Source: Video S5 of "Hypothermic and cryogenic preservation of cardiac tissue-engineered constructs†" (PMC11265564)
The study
The authors build cardiac constructs from 90% human iPSC-derived cardiomyocytes and 10% human fetal cardiac fibroblasts in a gelatin methacryloyl and collagen hydrogel, supported by a printed polycaprolactone fibre scaffold, and test ways of storing them cold or frozen.

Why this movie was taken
Constructs were made with cardiomyocytes at differentiation day 10, 14 or 21 to compare cell ages. This one should contain day-10 cells, filmed after about 7 days of construct culture and before any storage. It is a single bright-field view without fluorescent markers, recorded with a camera on a microscope while the construct was kept at 37 °C. The scaffold has hexagonal openings with 400 µm sides. The methods state that such videos last 20 s; no clock or scale bar is visible in the frames.

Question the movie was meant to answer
Does the construct move before storage, and if so, where and in what pattern?

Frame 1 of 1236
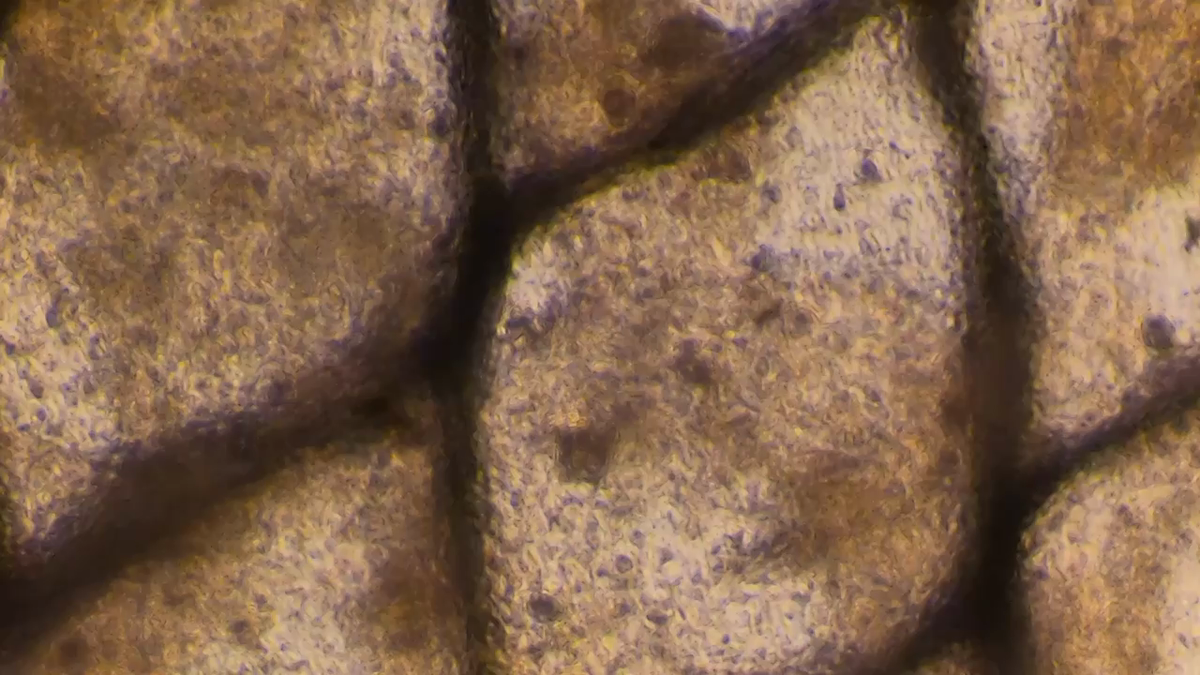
This construct is a small piece of engineered heart muscle, in which stem cell-derived cardiomyocytes and a minority of fibroblasts share a soft gelatin-collagen gel held by polycaprolactone fibres. Immature cardiomyocytes like these typically fire on their own: membrane depolarisation lets calcium in, the sarcoplasmic reticulum releases more, and sarcomeres shorten until calcium is pumped away again. Where gap junctions link neighbours, one cell's action potential recruits the next, so a whole patch can twitch together. Fibroblasts usually stiffen and remodel the matrix that carries this force. The movie asks whether cells put in at about differentiation day 10 have built such a network after a week, and whether each opening beats alone or in step with those across the fibres.

For now, the cells fill every opening in view as a crowded, grainy layer running right up to the opaque fibre walls. They are unevenly distributed: dense areas, probably thicker or more compacted tissue, block more light, while thinner areas let single rounded cells show. Cell type and viability cannot be read without markers. Nor can a still frame tell contraction from rest, so beating and coupling remain open; displacement that repeats and recovers would be the evidence.

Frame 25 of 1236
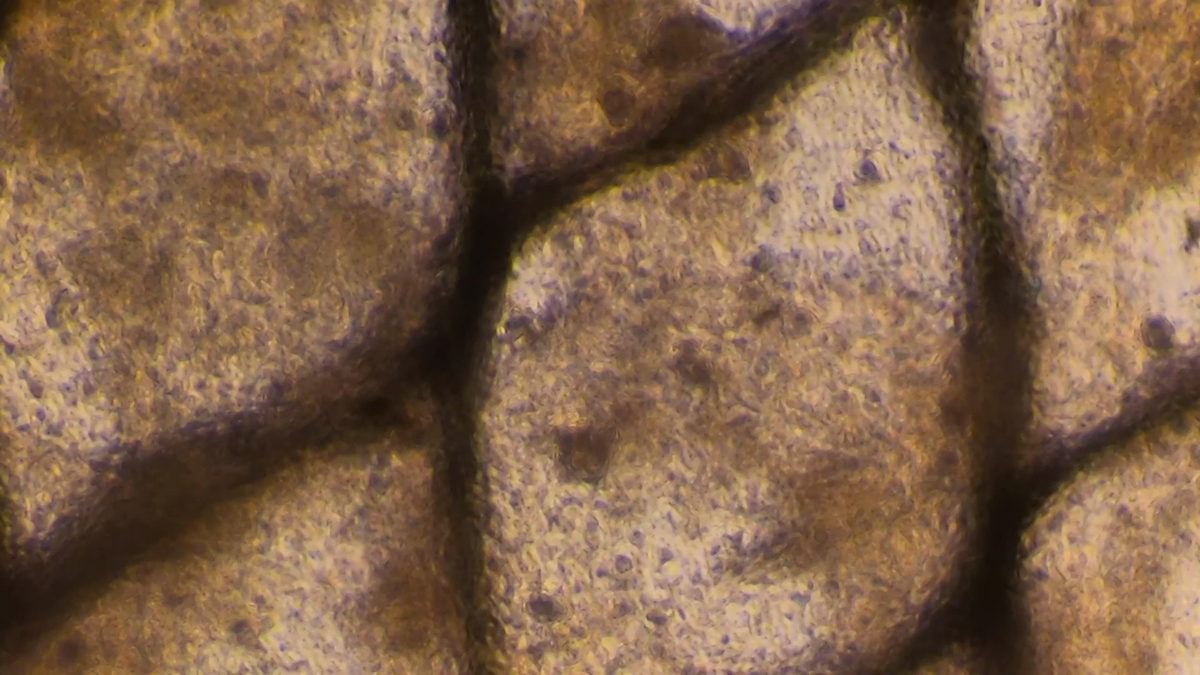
The tissue shows no clear beat in this interval: cells and dense clumps in the central opening keep their places relative to one another and to the fibre walls, and the bright, thinner patch beside the fibre junction neither narrows nor is pulled aside. Small differences in grain do not form a directed shift that returns, so they are not evidence of shortening.

If the full movie lasts 20 s, this stretch covers only about 0.4 s. Spontaneous beats in stem cell-derived cardiomyocytes are often about a second or more apart, so the cells may simply be between beats, with calcium low, cross-bridges mostly detached and pacemaking currents slowly bringing the membrane back to threshold. Equally, the cells could be quiescent, or shortening too weakly to displace the gel and fibres visibly. This stillness therefore says nothing yet about whether the openings are coupled.

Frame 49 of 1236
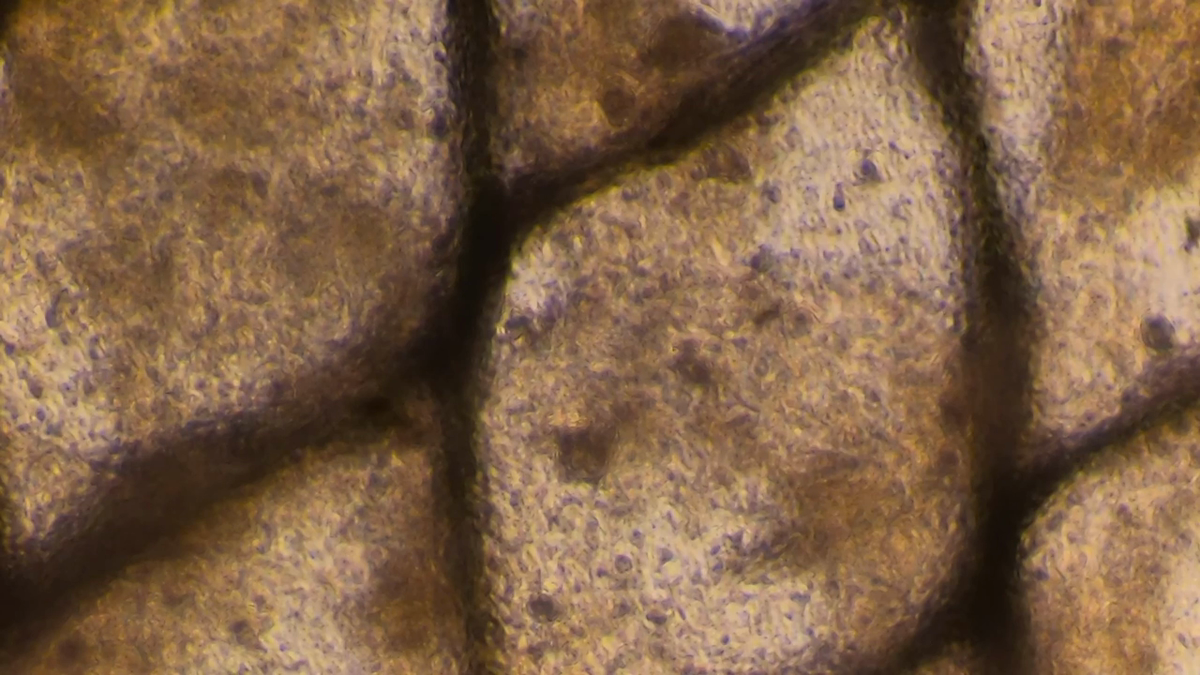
The tissue stays mechanically quiet for most of this interval, and then the large opening left of the fibre junction begins to contract. Its cells hold their resting arrangement until the last few frames. By the end the pale, elongated cells in the middle have started to lose their outline and a dark streak beside them is sharpening. The clumps in the central opening and the fibre walls keep their places.

If the movie lasts 20 s, the left opening rested for about 0.75 s before this, which fits a diastole in which pacemaking currents slowly bring the membrane to threshold. The change at the end covers only about 0.05 s, and shortening is roughly a third complete. That is too little to show relaxation, so from this interval alone a small shift in depth would look similar. A shift in depth should alter neighbouring openings equally, however, and the central opening does not change in this way.

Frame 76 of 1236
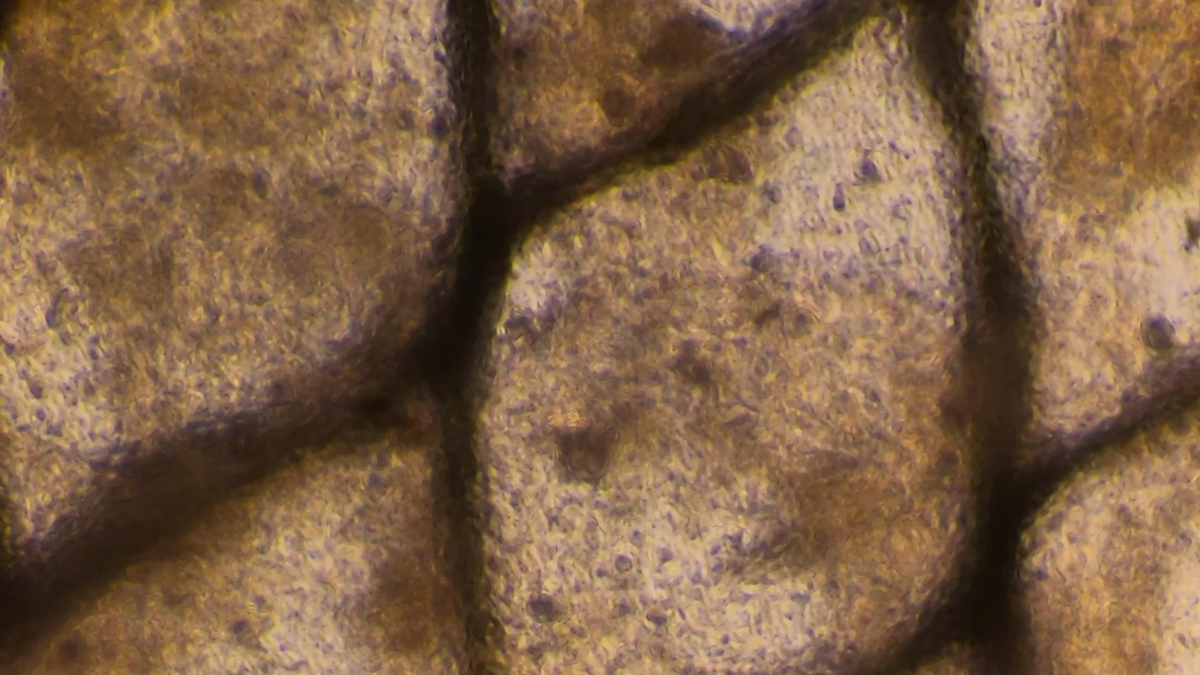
The tissue in the large opening left of the fibre junction contracts: this is the first beat. Cells on both sides of the opening move inward, the pale, elongated cells in the middle lose their outline, a dark streak sharpens beside them, and a dark cell by the upper dense patch stands out. If the movie lasts 20 s, the contraction passes its half-way point near the start of the interval, is strongest about 0.2 s later, and is half relaxed by the end, so it lasts about 0.4 s at half height. Such a course fits calcium release and sarcomere shortening followed by calcium removal.

The opposed, inward movement argues for cells pulling on the gel rather than a change of focus. Cells in the small opening above the junction shift weakly at the same time, across the upright fibre. The clumps in the central opening do not follow, and the fibre walls hardly move, as expected if polycaprolactone is much stiffer than the gel. Neighbouring openings therefore already differ in whether they share this beat.

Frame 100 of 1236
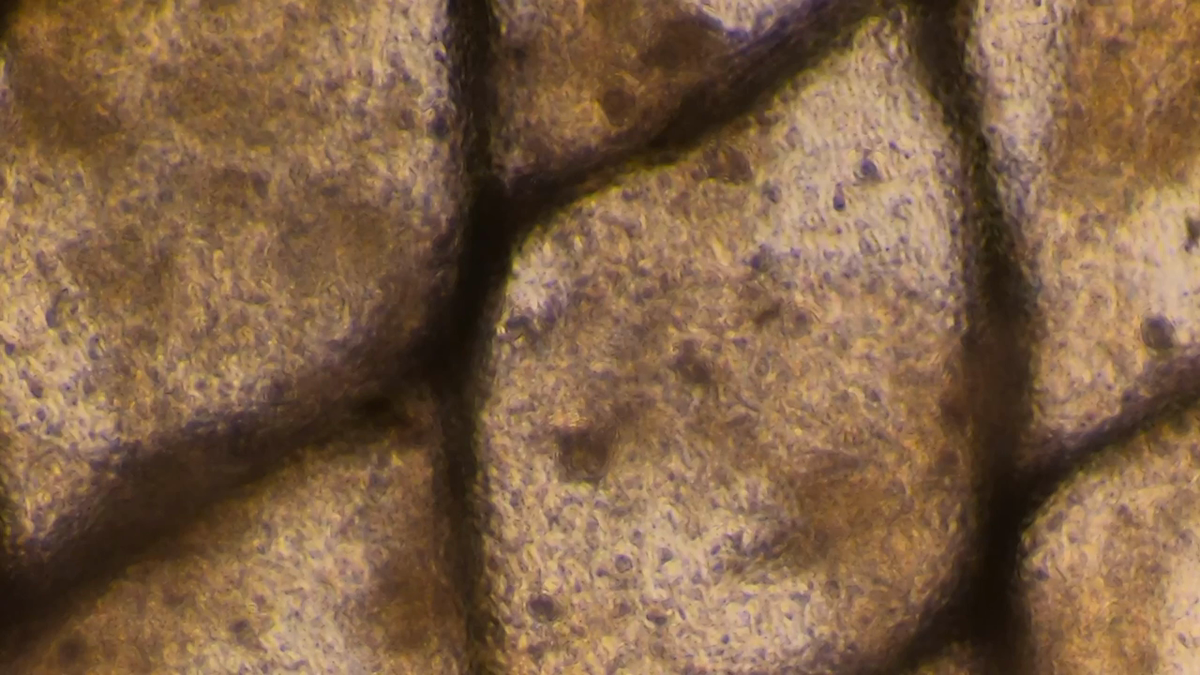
The tissue in the large opening left of the fibre junction finishes relaxing and then rests. At the start it is still partly contracted. The dark streak fades and the pale, elongated cells regain their outline, and if the movie lasts 20 s the opening is nearly back in its resting arrangement within about 0.15 s. It then holds still for the remaining 0.25 s or so. This fits calcium pumped back into the sarcoplasmic reticulum or out of the cell, cross-bridges detaching, and the stretched gel drawing the cells back.

The cells return to the places they held before the beat, so one contraction leaves no visible compaction. The central clumps still do not move. A single beat cannot give a rate, and it leaves open whether the central opening is silent or simply runs on its own, slower schedule.

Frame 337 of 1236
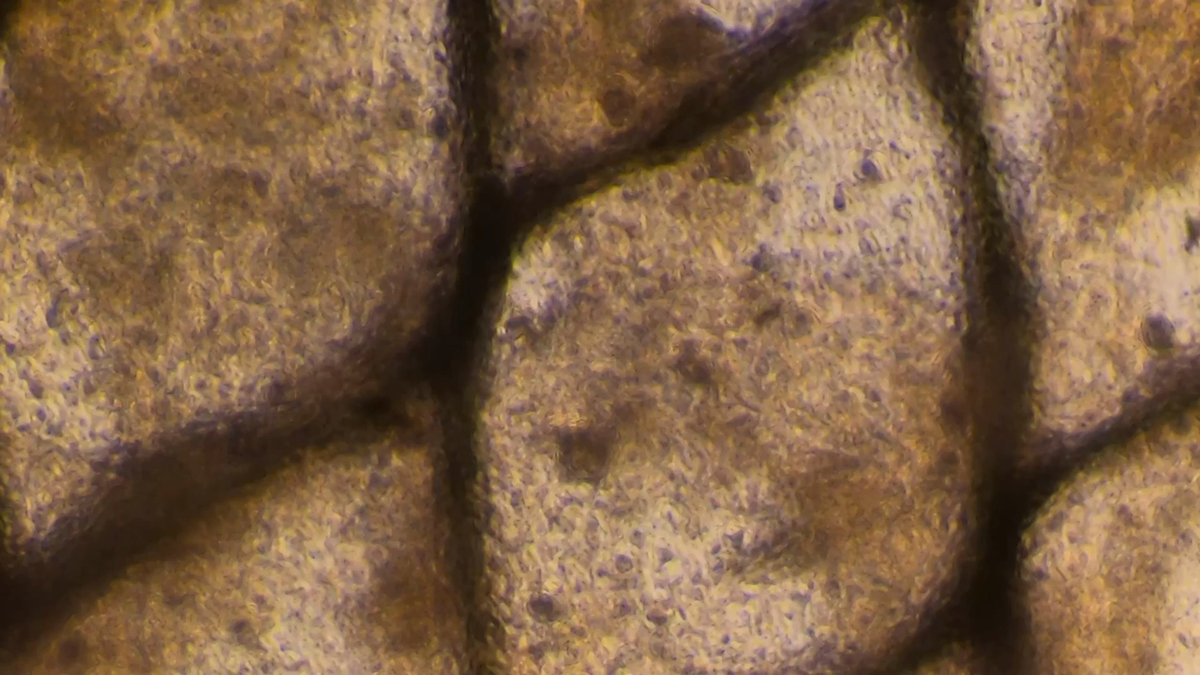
The tissue in the large opening left of the fibre junction beats twice more in this interval. Each time its cells draw inward, the dark streak sharpens and the dark cell by the upper dense patch stands out, then all recover. If the movie lasts 20 s, both beats last about 0.4 s at half height and follow the previous one by about 1.8 s, so this patch is keeping a slow rhythm of about 34 per minute. The small opening above the junction moves weakly with each beat, so a pull or an electrical signal probably crosses the upright fibre there.

The central opening is not silent. Between those two beats, one of its dense clumps, about 0.1 mm across if the openings have their nominal size, twitches once and recovers over about 0.5 s while the left opening rests. Because the clump moves when its neighbour is still and stays still when its neighbour beats, it is probably driven by its own pacemaker and not coupled to the left opening. Fainter changes also recur in a dense patch beside the fibre in the lower-left opening, and one small group in the lower-right opening moves briefly near the end. By the last frame the left opening is at rest, with no lasting compaction.

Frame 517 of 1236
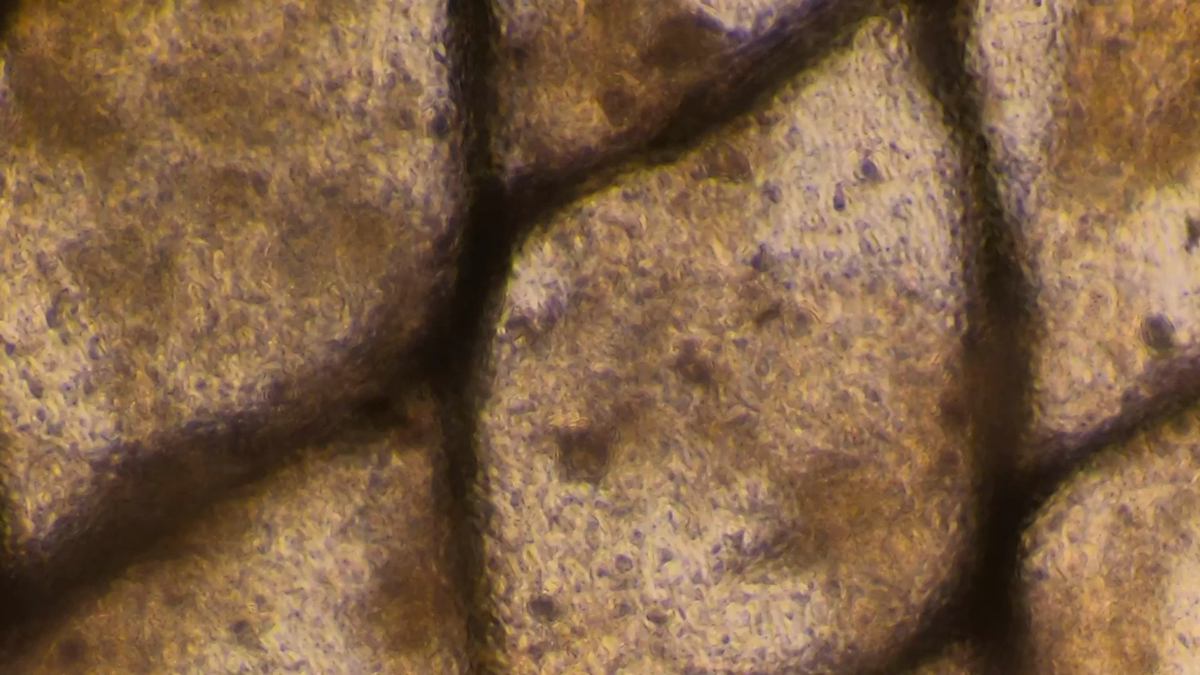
The tissue in the large opening left of the fibre junction beats twice in this interval, and its rhythm is not steady. If the movie lasts 20 s, the first beat comes about 1.8 s after the previous one and the second only about 1.2 s later. The dark streak sharpens, the pale, elongated cells lose their outline and the dark cell by the upper dense patch stands out in the same way each time. Shortening takes about 0.2 s, and the cells are back in place about 0.6 s after each beat begins.

The early beat is about as strong and as long as the others, so calcium stores had probably refilled largely within about a second. A shorter pause could mean that a different pacemaking cell fired first, or that the same one drifted to threshold sooner. The small opening above the junction again moves in step. The central clump that twitched on its own earlier stays still through both beats, which supports separate pacing in that opening. The left opening ends as it began, with no visible compaction.

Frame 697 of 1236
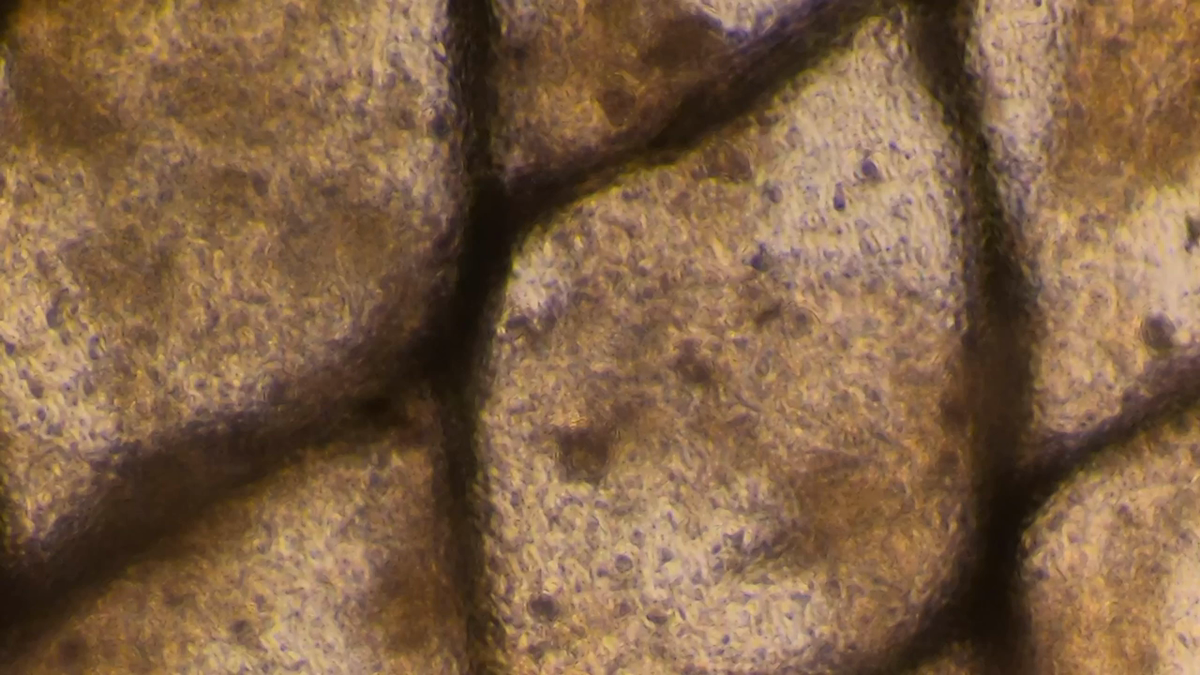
The tissue in the large opening left of the fibre junction beats twice more, and now the gap between beats falls to about 1.1 s if the movie lasts 20 s, the shortest so far. Each beat uses the same movements: cells on both sides draw toward the middle, the dark streak sharpens and the pale, elongated cells lose their outline. Such repeatability suggests that the same group of cells is activated each time, whatever sets the timing. Most cells shift by only a few micrometres, and some sharpen or fade, so part of the pull probably also runs through the gel's depth.

Early in the interval the dense clump in the central opening twitches a second time, about 4.8 s after its first, and it is already relaxing as the left opening begins to contract. Its order and delay relative to the left beats thus differ from before, as expected of two unlinked pacemakers. The fibre walls hardly move. The small opening above the junction continues to follow the left one, so coupling varies between neighbours. There is no visible fatigue.

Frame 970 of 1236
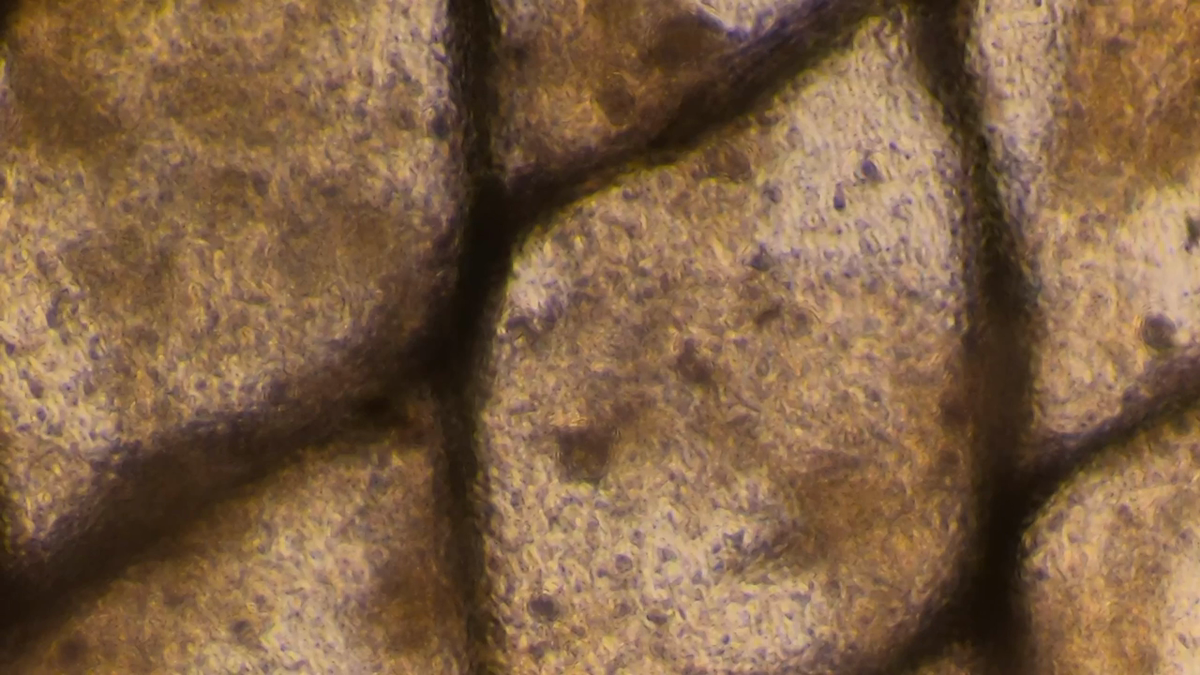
The dense tissue in the large opening left of the fibre junction beats three times here and returns to its resting arrangement after each, so it has not visibly compacted. If the movie lasts 20 s, the gaps are about 1.5, 1.5 and 1.2 s. Shortening takes about 0.2 s, the contracted state holds briefly, and most of the relaxation also takes about 0.2 s, with a small, slower tail. The tail may reflect immature calcium removal or the slow recoil of the gel. The far edge of the patch relaxes slightly later than its middle.

Movement is largest in the middle of the opening and falls to almost nothing beside the upright fibre, where the dark cell hardly shifts, probably because the stiff fibre anchors the gel. Beyond that fibre, however, the small opening above the junction moves again in step and more strongly away from the wall than next to it. That pattern suggests its own cells contract, rather than being dragged. After the third beat, while the left opening rests, the central clump twitches by itself once more, about 6.4 s after its previous twitch.

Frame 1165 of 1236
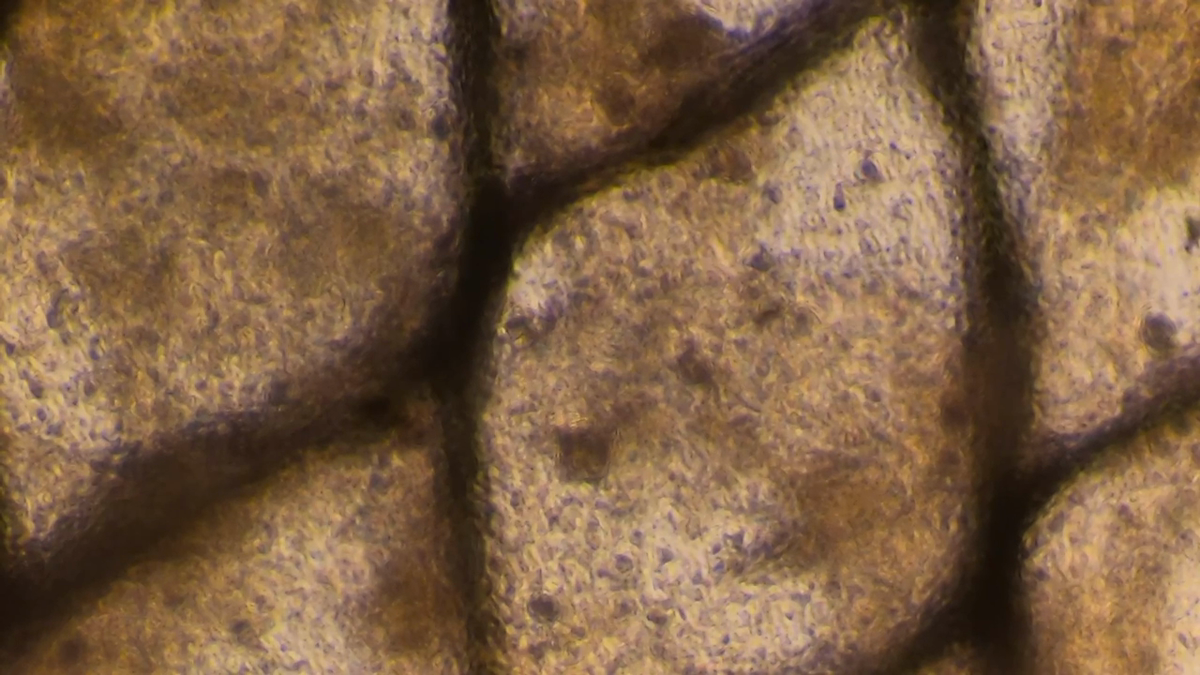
The dense tissue in the large opening left of the fibre junction beats twice more, about 1.6 and 1.7 s after the preceding beats if the movie lasts 20 s. Twelve beats have now passed, and the latest differ from the earlier ones by only a few per cent in extent and duration, so contraction shows no visible weakening. The dark streak sharpens and the pale, elongated cells lose their outline as before, then recover, and the patch rests from shortly after the second beat to the end of the interval.

Such recovery suggests that calcium cycling and gel elasticity reset the tissue each time. Stem cell-derived cardiomyocytes typically lack much of the potassium current that steadies resting voltage, and so are often depolarised and spontaneously active (PMC10751953); several groups of cells could therefore act as pacemakers in one construct. The small opening above the junction still follows the left one. The central clump stays still through both beats, while a small group in the lower-right opening makes a second weak movement, about 11 s after its first. This construct moves before storage, but as several local rhythms rather than one shared beat.

